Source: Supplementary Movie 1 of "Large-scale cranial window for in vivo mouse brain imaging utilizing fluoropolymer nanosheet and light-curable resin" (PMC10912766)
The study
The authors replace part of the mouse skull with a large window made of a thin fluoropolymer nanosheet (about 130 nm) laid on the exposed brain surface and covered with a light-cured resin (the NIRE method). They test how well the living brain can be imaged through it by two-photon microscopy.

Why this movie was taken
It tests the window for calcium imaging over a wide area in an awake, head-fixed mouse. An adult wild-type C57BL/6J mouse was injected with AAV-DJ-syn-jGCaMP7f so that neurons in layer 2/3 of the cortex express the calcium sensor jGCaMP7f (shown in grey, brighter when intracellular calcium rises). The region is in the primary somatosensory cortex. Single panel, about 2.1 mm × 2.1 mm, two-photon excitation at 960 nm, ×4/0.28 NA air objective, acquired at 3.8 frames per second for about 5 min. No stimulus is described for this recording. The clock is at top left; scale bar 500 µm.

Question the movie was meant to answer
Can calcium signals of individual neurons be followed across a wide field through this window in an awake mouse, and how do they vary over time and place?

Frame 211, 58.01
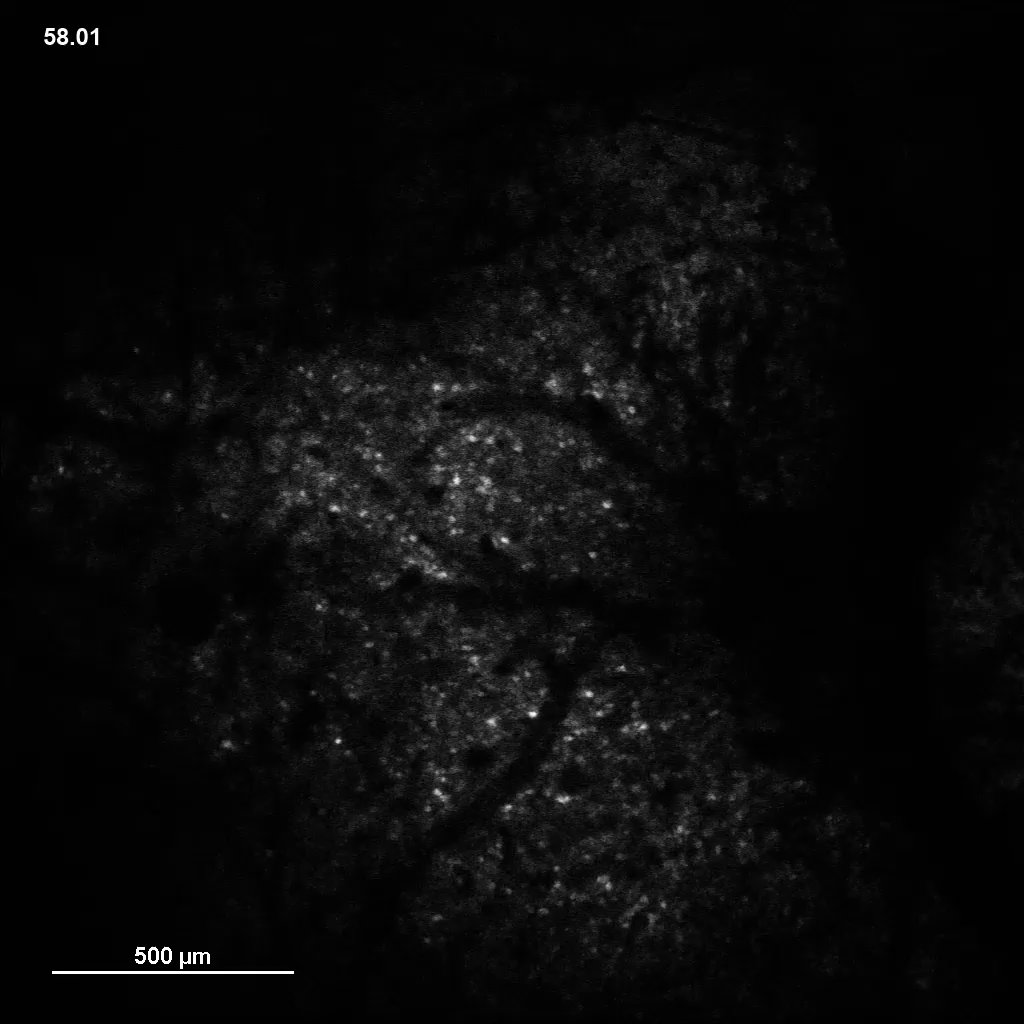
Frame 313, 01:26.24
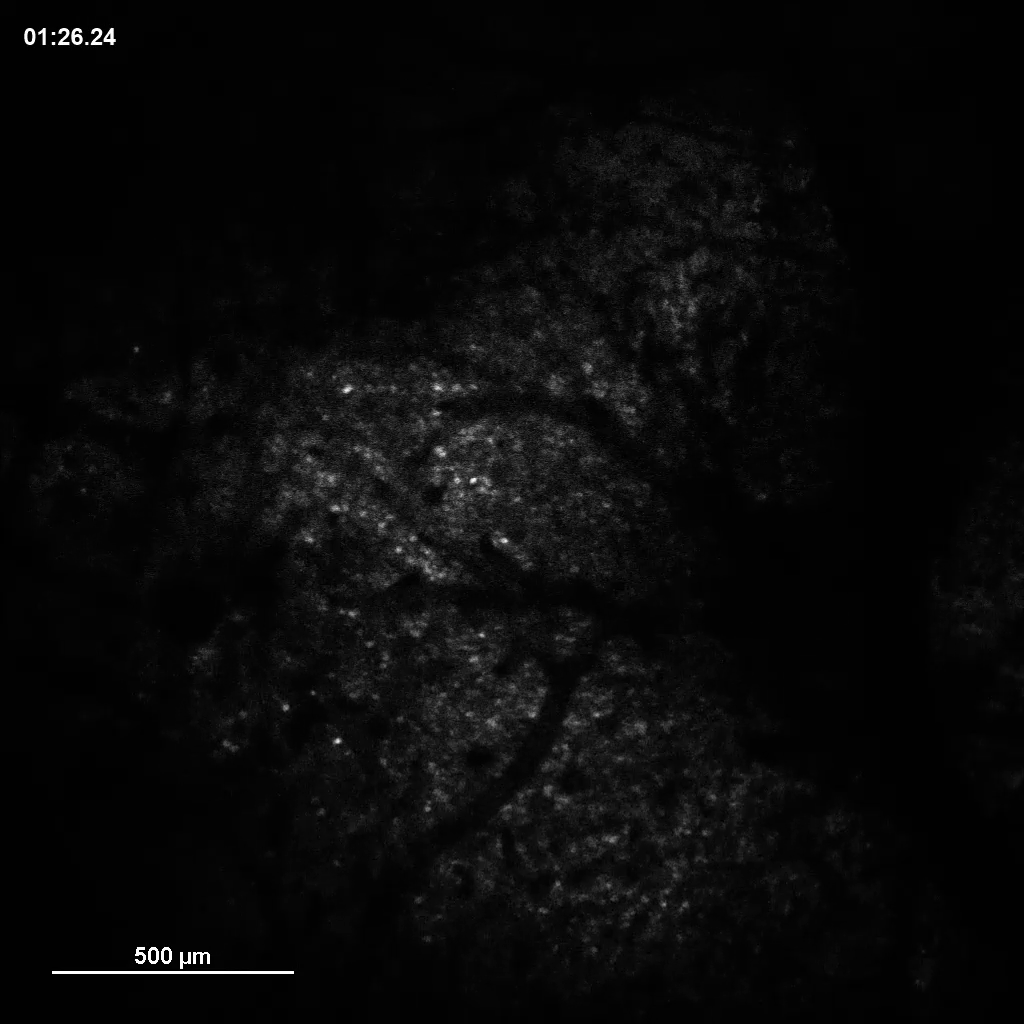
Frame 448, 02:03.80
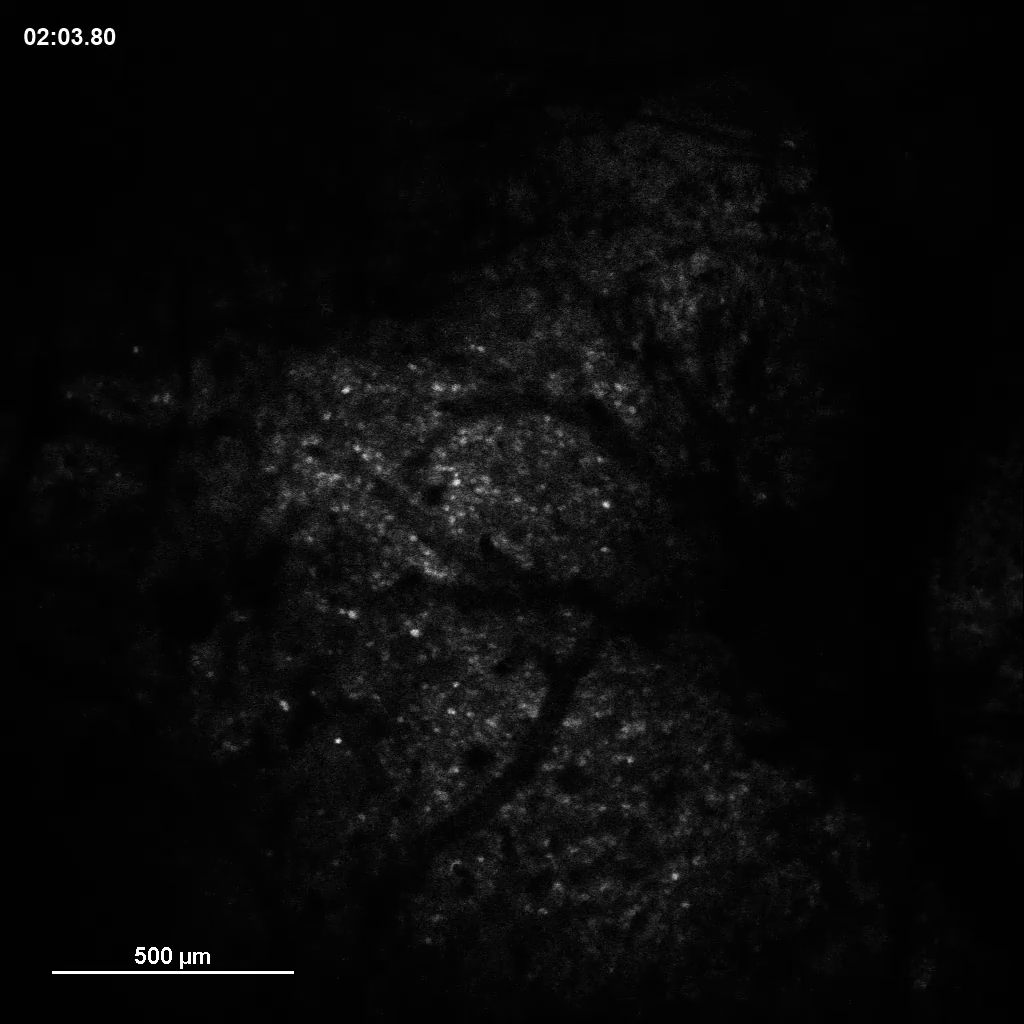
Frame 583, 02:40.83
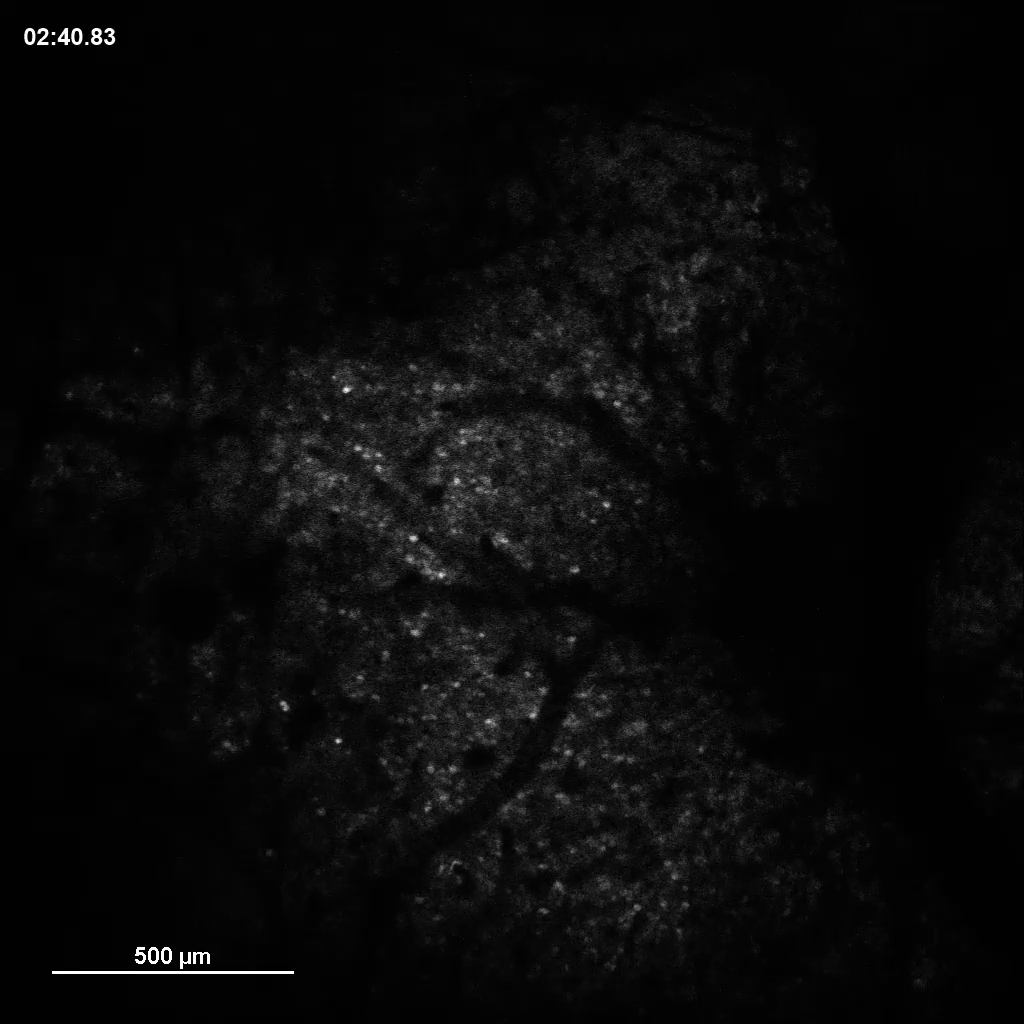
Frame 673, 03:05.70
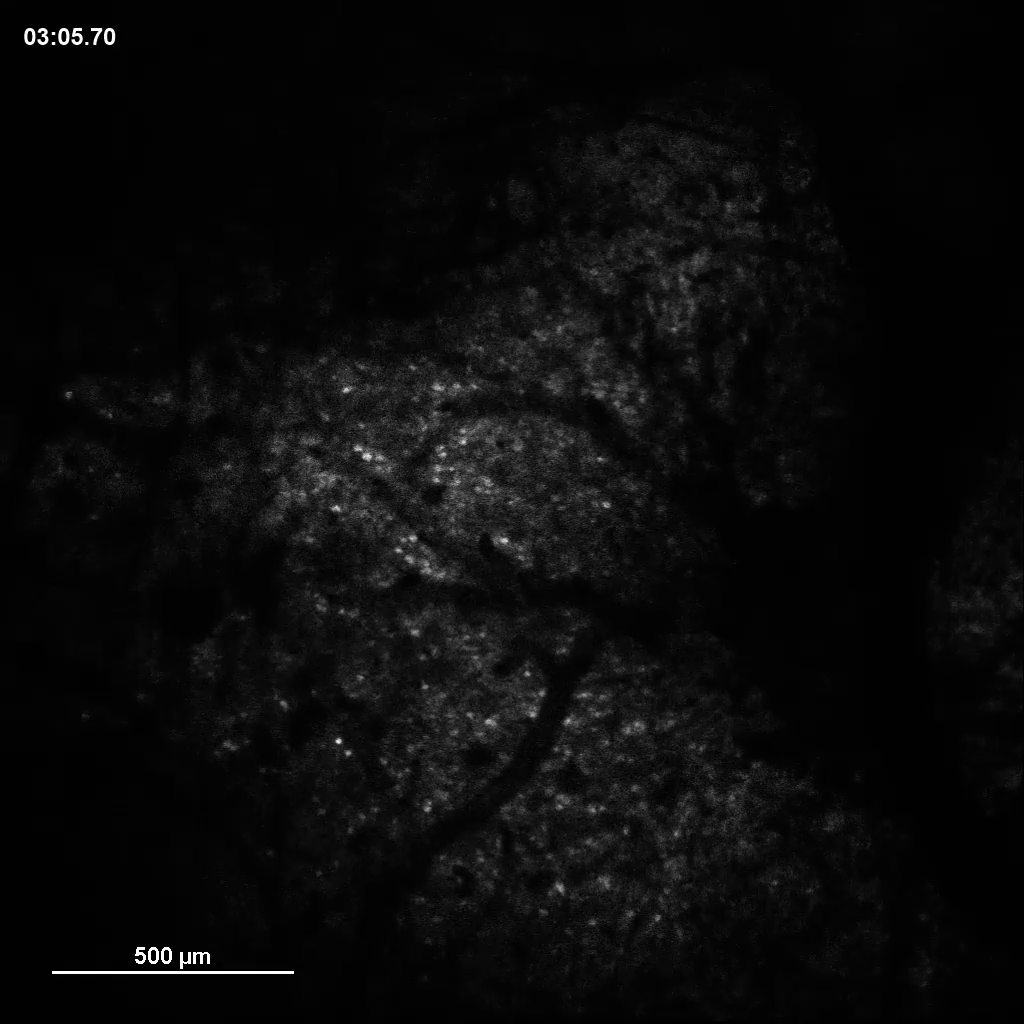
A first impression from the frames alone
Cells beside the descending vessel join population bouts late, in four separate bouts. Frames and earlier notes: after the 47 s bout peaks (51-52 s), a soma against the vessel is still climbing at 57 s. After the 183 s bout one strengthens through 202 s. After the 216-218 s bout several peak only at 221-228 s. After the 236 s bout cells around the vessel brighten from 241 s. The place recurs; whether the same cells are involved each time is not established. Inference: this could be a late-recruited group, for example cells driven by the end of movement, by slow neuromodulation or by vascular or metabolic signals. The main rival is optical: the vessel shadow narrows over the same seconds in at least two of the bouts and would uncover cells at its edge. Strong rises in single cells beside unchanged neighbours favour spiking for some of them, but the repeated order was not explained in the notes.

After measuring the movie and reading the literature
Widening vessel shadow makes nearby cells look late
Nerve cells beside one blood vessel seem to join bursts of activity late at least partly because the vessel's shadow widens as a burst begins and dims them; whether any real delay remains could not be settled for every burst.

Two limits come first. The test that would settle this, a calcium-insensitive marker with a vessel dye, is not available. And one of the four bouts, at 236 s, resists correction.

In this awake mouse, brightness across the somatosensory field rises in bouts. As a group, the 45 cells within 25 um of the descending vessel lag cells somewhat farther away in three of the four bouts named, by 2 to 7 s; the 47 s bout shows no lag. It is not a recurring set of cells: 1 of 45 was late twice and none more often in raw traces.

What is seen is a widening shadow. The vessel's dark band, about 55 um across, widens in 14 events, and its lumen darkens in 14 of 14. Across these events 40 of the 45 near cells typically dim, against 535 of 1264 distant cells. At eight lesser events the margin still dims in eight of eight while tissue 60-120 px away stays level. Brightness that dips at onset and then rebounds will look like late recruitment.

How much of the delay this explains is less certain. With vessel width in the fit, the pooled lag falls from 2.5 to 0.25 s, and the 183 and 216 s lags go to about zero. Using the other half of the vessel or lumen darkness gives the same best value. But when the width effect is measured only outside the bouts, 0.75 s remains pooled and 1.5 s at 216 s, with intervals reaching zero or below, and upper limits of 4.25 and 3.0 s. At 236 s the lag stays above 5 s in both fits; there the method also misjudges an injected delay.

Single late somata are not peculiar to the vessel: about 13-21% of near cells and 15-17% of mid-distance cells are brighter after than during a bout.

The cause of the widening is inferred. Four other vessel segments do not follow it and there is no lateral shift, which favours dilation of this vessel over brain movement. Width leads remote brightness in three of four bouts, so movement-linked dilation is likelier than a local response to the bout; such dilation is known in this cortex. Fig. 3 does not show whether it is an artery.

The paper does not analyse this. Occlusion by vessels in two-photon imaging is already described. No new late-recruited population is supported, though a small one is not excluded.

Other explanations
1. True late vessel-side group, in addition to the shadow: about 10%. For: 236 s stays uncorrected, the out-of-sample fit leaves 1.5 s at 216 s, and late cells are slightly more frequent near the vessel. Against: 47 s has no lag (-0.5 s), 183 s vanishes, 1 of 45 cells recurs twice.
2. Ordinary asynchronous firing of single cells: about 85% for the particular somata followed, and a plausible cause of the 236 s residue, since late-bright cells are 15-17% of those 24-90 px away too.
3. Brain movement, not dilation, as cause of the wider shadow: about 10-15%; still an optical artefact. For: at half-rise, width leads remote brightness by 5.5, 0, 0.6 and 1.1 s, early for a local neurovascular response. Against: no lateral shift, and four other vessel segments do not follow (width correlation 0.06-0.29, lumen darker in 2, 4, 7 and 10 of 14 events against 14 of 14). Movement-linked dilation fits both; behaviour is unknown.
4. Vascular or metabolic drive of neurons: under 3%; lumen and neuropil bands dim too, also at lesser events. Not directly testable here.
5. Regional timing: a minor contributor, about 40%. Raw half-rise differs from far cells but not from mid-distance cells in the 183, 216 and 236 s bouts.

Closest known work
PMC12119086 (opened), nearest: eLife 2025, haemodynamic occlusion in two-photon imaging of awake mice. GFP neurons show apparent activity, with brightness inversely related to vessel area; it cites Shen et al. 2012 (not opened) for arteriole dilation dimming cells beneath. Same: vessel size falsifies layer 2/3 signals. Different: GFP control in V1/ACC; here jGCaMP7f in S1 with a 0.28 NA lens. Left as new: only that the artefact can look like a delay in vessel-side cells, in one movie of one mouse.
PMC7556878 (opened): pial arterioles in mouse somatosensory cortex dilate rapidly at locomotion (onset 0.59 +/- 0.31 s). Same: fast dilation in awake S1. Different: dye-filled vessels and recorded locomotion; the opened passages do not address cell timing.
PMC10912766 (source, opened): the movie, without this analysis.

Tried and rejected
Lateral drift (rejected). Duplicate frames (none). Single-cell peak-time tests: no near-versus-mid delay, but they miss injected delays, so these nulls are not relied on. Group-trace lag fit recovers an injected 3 s lag at 183, 216 and pooled (3.0-3.75 s), gives 2.0 s at 47 s, and fails at 236 s (7-7.5 s), so 236 s cannot be judged. Circularity of width: checked with the other half of the vessel and lumen darkness (intervals reach 7-8 s) and an out-of-sample gain (weaker correction). Fixed windows on other dark holes were noisy; replaced by width of four other vessel segments.

